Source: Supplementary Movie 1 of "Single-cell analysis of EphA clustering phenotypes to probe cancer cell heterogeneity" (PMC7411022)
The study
The authors let suspended human cancer cells settle on a glass-supported fluid lipid bilayer carrying fluorescent ephrinA1, the ligand of EphA receptors. The ligand can diffuse laterally in the bilayer and is bound by EphA receptors on the cell surface. They image how ligand and bound receptor are arranged under single cells, and compare cell lines from several cancer types.

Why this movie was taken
It is the live recording for one line, PEO1 (human ovarian cancer); a companion movie shows another line, HeyA8. One cell is shown in three side-by-side views. Left: fluorescence of Alexa 568-ephrinA1 (bright = more ligand). Middle: reflection interference contrast microscopy (RICM), where dark regions mark places where the cell membrane is in intimate contact with the bilayer. Right: probably transmitted bright-field light; the available description does not confirm this. There are 61 frames, with no clock or scale bar. The paper mentions about 30 min of observation for PEO1, but the frame interval is not given.

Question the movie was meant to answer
Does the distribution of ephrinA1 under a PEO1 cell change over time, and if so how and where relative to the cell's contact with the bilayer?

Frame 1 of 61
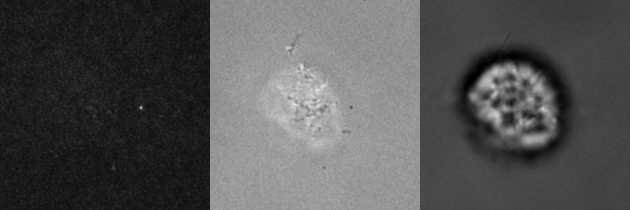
A PEO1 ovarian cancer cell is meeting a surface that mimics a neighbouring cell's membrane, a fluid bilayer whose ephrinA1 can drift sideways. When EphA receptors (EphA2 is the usual partner in such cancer cells) bind ephrinA1 across a cell-cell junction, the complexes are known to cluster, activate the receptor's kinase and signal to the actin cytoskeleton, adhesion and endocytosis. Because the ligand here is mobile, bound receptors can gather it or carry it along, so the Alexa 568 pattern reports where the complexes go, and RICM shows whether that matches intimate contact.

At this point the cell appears to have only just settled. Its body is rounded and unspread, and its underside is mostly bright in RICM, with small dark specks where membrane, perhaps microvilli or ruffles, touches the bilayer; no broad tight contact has formed. A thin process, probably a filopodium, reaches out from one side. EphrinA1 is still nearly uniform, with at most faint specks under the cell, so receptors have not visibly concentrated it. One bright punctum at the cell margin coincides with a small dark RICM spot: it could be ligand captured at a protrusion tip, or a pre-existing aggregate on the bilayer.

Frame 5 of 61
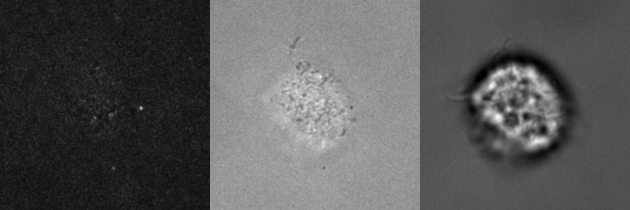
The cell is turning scattered touches into a broader, finely punctate contact, and its receptors are probably starting to capture ephrinA1 there. In RICM, dark specks now dot more of the underside, including parts that were smooth and bright before, so more of the membrane reaches the bilayer, though still only at points. Over the same frames, faint ephrinA1 puncta become more numerous under the cell, within this speckled zone. The likely process is that each touch lets EphA bind freely diffusing ligand, and small complexes build up where the membranes stay close. Enrichment is weak, with no large-scale sorting yet.

The cell is also probing its surroundings: a second thin process, probably a filopodium, emerges from another side, while the first bends.

The bright marginal punctum has not moved, nor has a fainter one beyond the cell, and each sits on a fixed dark RICM spot. This favours pre-existing bilayer aggregates over ligand captured by a protrusion.

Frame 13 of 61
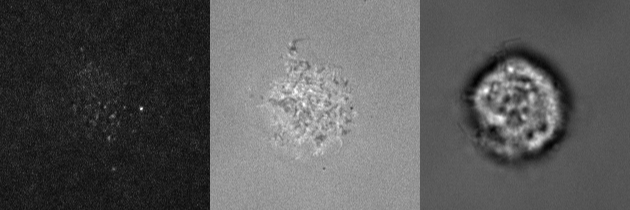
The cell is spreading its contact across more of its underside, probably by actin-driven protrusion of its margin together with adhesion by receptor-ligand bonds. In RICM, the textured footprint extends into the flank that was smooth and bright, and its fine specks give way to short, irregular dark patches separated by bright gaps. The membrane therefore remains corrugated, with no continuous tight contact. In transmitted light, the blurred lobe on that flank joins a rounder outline, as if it were settling toward the bilayer. The first process now joins the footprint through a dark contact at its base, while the second shortens and is largely lost from view.

EphrinA1 puncta become somewhat more numerous and distinct, but remain small and dispersed, mostly in the interior and one half of the footprint. Several dark contacts near the opposite margin have little matching ligand. Close apposition alone thus does not predict enrichment; newer contacts may have had less time to capture ligand, or receptor engagement may differ locally. There is no clear inward transport yet.

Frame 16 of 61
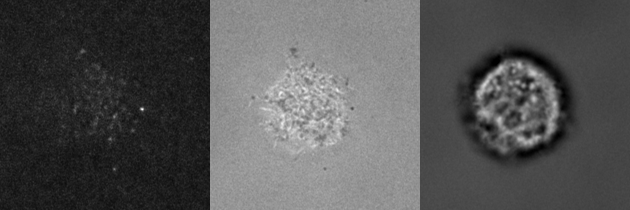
The cell is remodelling its contact rather than simply enlarging it, while its receptors probably capture a little more ephrinA1. In RICM, several short dark patches, especially near one margin, break up into a finer, brighter texture, so individual close touches appear transient, as expected if actin-driven microvilli or ruffles keep rearranging. The newer flank becomes more textured, and the footprint and cell body grow rounder. Part of the finer texture could be a slight focus change.

The first process shortens and its dark link to the footprint fades, leaving an isolated touch. There, a faint ephrinA1 spot becomes clearer over the last two frames, probably because EphA on the process holds ligand at that contact.

Under the body, dim ephrinA1 specks spread into some of the previously ligand-poor margin, modestly favouring delayed capture over a lasting local difference in receptor engagement. The newer flank remains weak, and ligand shows no inward transport or large-scale clustering.

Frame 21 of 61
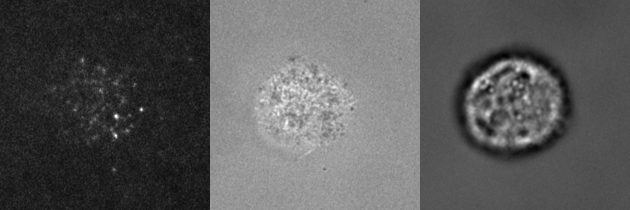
The cell's receptors now appear to be building real ephrinA1 clusters. Puncta brighten across much of the footprint, and two become as bright as, or brighter than, the fixed marginal aggregate. One, near the margin, stands out by frames 18-19; the other, about halfway from margin to centre, mainly by frame 20. Once bright, both stay nearly in place, which suggests local capture and EphA clustering. Both sit on some of the darkest RICM contact, and bright ligand across the footprint now lies on dark contact more often than chance, so tighter apposition and ligand accumulation probably reinforce each other.

On the opposite flank, the cell extends a smooth, sharply edged margin, probably a thin lamella held just off the bilayer. It carries few dark touches and little ligand. The blurred lobe merges into a rounder body.

The remaining process draws in, and between frames 16 and 17 its dark RICM touch and its ephrinA1 spot move together to the footprint edge. Bound receptors were probably pulled along with the retracting cortex. The other puncta show no general inward movement.

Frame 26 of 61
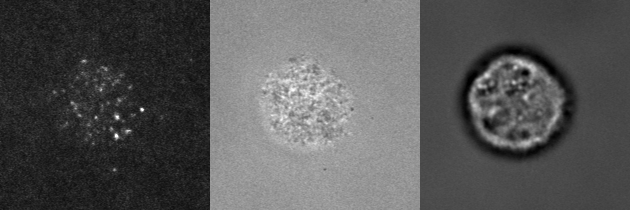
The cell's receptors keep building ephrinA1 clusters locally, so the weak early enrichment is becoming a stable, dispersed pattern. Many dim puncta grow more distinct across the footprint. The two bright ones hold their positions, and a punctum near the marginal one strengthens by frame 26. The RICM texture around them keeps changing, but the membrane directly under the bright clusters stays darkly apposed. Dark contacts rich in ligand also last longer than dark contacts poor in it. Many EphA-ephrinA1 bonds together therefore probably pin the membrane down, although contacts that are stable for other reasons could simply have more time to gather ligand. There is still no collective inward transport.

On the opposite flank, the smooth lamella is short-lived: its sharp edge fades between frames 24 and 25, leaving a narrow smooth rim, so the membrane probably partly withdrew and partly settled. Ligand there remains sparse.

The body stays rounded and the speckled footprint draws in slightly, by roughly a tenth of its area, while granules or vacuoles shift. The cortex is therefore active, but has not produced broad adhesion.

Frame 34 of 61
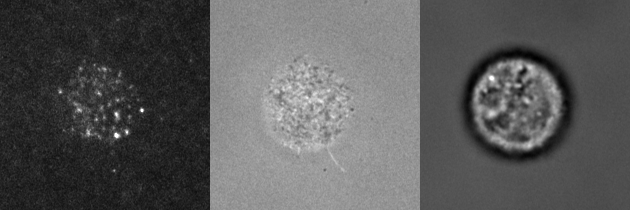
The cell is probing again without spreading: it repeatedly sends out a thin process, probably a filopodium, from the margin beside its brightest marginal ephrinA1 cluster. A stub at frame 27 lengthens by frame 29, is shorter at 30, long and pointing elsewhere at 31, short and bent at 33, and long again at 34. Such reversals suggest actin extension and withdrawal, or swinging out of the RICM focal depth. The process is mostly bright in RICM and carries no visible ligand, so it probably hovers above the bilayer without forming enough bonds to cluster receptors.

Under the body, EphA-ephrinA1 clusters persist, mostly on dark RICM contact, and some strengthen, including one near the margin. Two edge clusters on different sides drift inward: a punctum on the ligand-poor flank, and the spot left where the first process drew in. Each covers roughly a tenth of the footprint radius while the footprint's edge is retracting, so cortical flow or membrane retraction probably pulls their bound receptors. The two main clusters barely move, so inward transport is real but confined to parts of the edge.

The body outline smooths into a circle, while contact remains speckled.

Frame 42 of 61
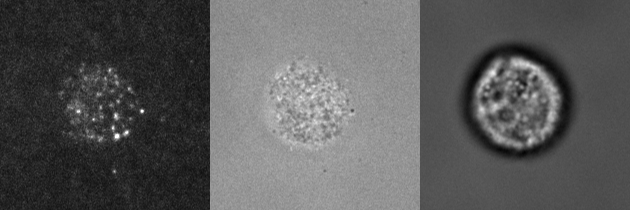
The cell has stopped probing with its filopodium but goes on reshaping its cortex, while its EphA-ephrinA1 pattern is mostly maintained and filled in locally. The long process is gone from RICM by frame 35 and does not return in these frames, so it was withdrawn or swung up out of view, leaving no ligand behind.

The brightest clusters hold their places on persistently dark RICM contact. A punctum inside the formerly ligand-poor flank strengthens roughly where it already lay, and small puncta become clearer along the nearby edge from about frame 39, consistent with slow capture at later contacts. The edge punctum that had been drawn inward on this flank loses about half its contrast by frame 40, so not every assembly is stable: its ligand may have dispersed, or been internalised.

RICM contact remains speckled and does not expand; the footprint is slightly smaller than before. The body becomes slightly less circular by frames 41-42, with a flattened side, and vacuoles and granules rearrange, probably reflecting uneven cortical tension. This activity produces neither spreading nor collective ligand transport.

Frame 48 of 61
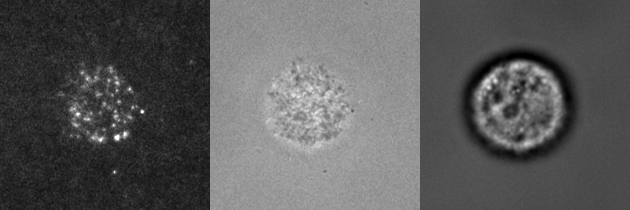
The cell is now loading more ephrinA1 into receptor clusters along the margin that already held a bright one. A faint group of puncta there gains about 70% in signal and stands out by frame 46, so that by frame 48 several bright clusters line this edge. Puncta also become more distinct across the interior and into the formerly ligand-poor flank, so the delayed-capture explanation gains support over a lasting lack of receptor engagement. The fixed aggregate gains little over the same frames, so focus or illumination explains only a small part.

One assembly does the opposite: the bright cluster halfway to the centre loses about a third of its peak, while ligand around it does not fall. It has probably loosened into a spread-out group rather than been internalised.

In RICM, the fine speckle gives way to coarser dark patches, more evident near the margin, while the centre stays relatively bright. Closer peripheral apposition probably favours EphA binding and clustering there. Nothing converges on the centre.

The flattened side rounds out again by about frame 44, and vacuoles keep shifting without spreading, so the earlier deformation was transient, probably a passing imbalance of cortical tension.

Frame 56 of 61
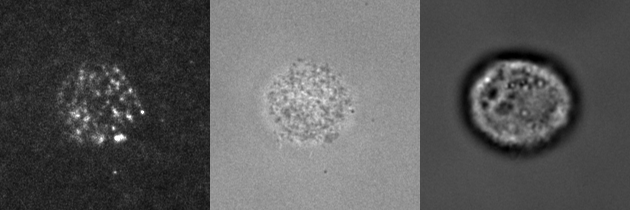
The cell consolidates its strongest marginal EphA-ephrinA1 assembly, which may be growing from separate clusters into a larger adhesive patch. The outer of two neighbouring bright puncta slides along the margin toward its almost stationary partner, and they are barely separable by frame 53. By about frame 50 a compact dark RICM patch lies under them and persists. Clustered receptors probably pull the membrane down, and the tighter gap favours more binding, though which came first is unclear. The match is not peculiar to this patch: most of the brightest ligand elsewhere also lies on dark contact. The final approach covers only a short distance along the edge, so it suggests coalescence or cortical pulling rather than transport toward the centre.

The cluster halfway to the centre, which had loosened, becomes compact and bright again by frame 56, so assemblies can disperse and reform. Several puncta on the side facing the fixed aggregate also grow brighter.

The body becomes oval toward that same side by frames 55-56, after small bulges there, and the footprint edges slightly outward. Uneven cortical tension or weak protrusion could explain this; it is not yet real spreading.

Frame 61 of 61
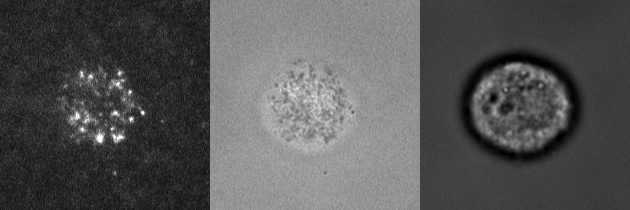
The cell ends the movie still gathering ephrinA1 and reshaping its clusters, without drawing them to the centre. The merged assembly at the margin stays bright through about frame 60, then looks uneven or split at frame 61. Its total ligand hardly changes, so the molecules probably rearranged locally rather than being lost or internalised. The compact dark RICM patch beneath it also breaks into smaller spots, so that tight contact was partly reversible, perhaps because cortical movement loosened it. Its neighbour along the same edge gains ligand and becomes compact from about frame 57, as the contact beneath it darkens.

Around part of the footprint, a smooth, bright RICM rim becomes clearer by frames 58-61, probably membrane held just off the bilayer, with little ligand. Inside it, contact becomes coarser but remains speckled. The body's ovality lessens, one side flattens briefly at frame 59, and it ends only mildly oval, so the earlier bulging did not become spreading.

Over the whole movie, nearly uniform ephrinA1 became persistent, dispersed clusters that came to lie mostly on dark, close contact, and the brightest shifted from the centre toward the outer half of the footprint, inside a ligand-poor rim.

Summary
The PEO1 cell touches a membrane mimic in which ephrinA1 can diffuse. EphA receptors probably capture ligand wherever the membranes come close, and multivalent clustering then holds it there. At frame 1 the cell rests on scattered specks of contact over nearly uniform ligand. By frame 16 speckled contact covers most of its underside, with faint ephrinA1 puncta. Between frames 16 and 26 distinct clusters form on dark contact, the brightest near one margin and halfway to the centre. From frames 16 to about 36 the footprint draws in slightly and a few edge clusters move inward with it, while a thin process (frames 27-34) gathers no visible ligand. By frame 48 more clusters line the margin and fill the once ligand-poor flank. Two marginal clusters merge around frame 53 and look split again at frame 61, without losing ligand overall. Ligand signal under the cell rises about ninefold, against about twofold for a fixed aggregate, while the cell stays rounded and unspread. Frames are the only clock; if the movie covers the reported 30 min or so, clusters become obvious within roughly the first 10-13 min.

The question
Yes, the distribution changes: nearly uniform ephrinA1 becomes persistent, dispersed puncta (frames 1, 16, 26), then brighter clusters, more of them toward the periphery (frames 48, 61). They do not accumulate centrally. The match to close contact develops over time. At frame 1 ligand and dark RICM are unrelated, and at frame 13 many dark contacts still carry little ligand, but from about frame 30 nearly nine-tenths of the brightest ligand lies on the darkest third of the contact. The movie's description attributes the dynamics to active cytoskeletal transport of receptors. Here most clusters brighten nearly in place, moving typically less than a tenth of the footprint radius with no net radial direction; clear movement is limited to a few edge clusters and the marginal merger. Local capture is therefore the simplest reading for most clusters, but one cell without a frame interval or receptor label cannot exclude active transport below the resolution, internalisation or turnover. The companion HeyA8 cell gathers ligand into broad patches on dark contact, which this cell does not.

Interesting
1. Ligand-rich contacts are the stable ones. About three-quarters of dark contact rich in ligand is still dark six frames later, against under half where ligand is poor (frames 21-56). Bonds may pin the membrane, or stable contacts may gather more ligand. EphA2 is known to form higher-order oligomers on ligand binding (PMC9512837) and to pack through receptor-receptor interfaces in crystals (PMC12102760), which could help. Sure of the association, unsure of the cause. Test with clustering-deficient EphA2 mutants and photobleaching of ligand.

2. The brightest spots shift from the footprint's centre to its outer half, inside a ligand-poor rim, and the centre stays brighter in RICM than the zone around it (frames 48, 61). Tighter peripheral apposition or cortical retention could explain this, and weak inward transport the lack of central accumulation. Fairly sure of the pattern, unsure of the cause. Test with radial profiles of many cells, an actin reporter, and inhibition of actin or myosin.

3. Assemblies are remodelled. An edge punctum fades by frame 42, the cluster halfway to the centre loosens around frames 44-54 and reforms by 56, and the merged cluster splits at frame 61 with its total ligand unchanged. Local rearrangement explains the last two better than endocytosis; the fading punctum could be either. Moderately sure. Test with tagged EphA2, dynamin inhibition and imaging above the bilayer for internalised ligand.

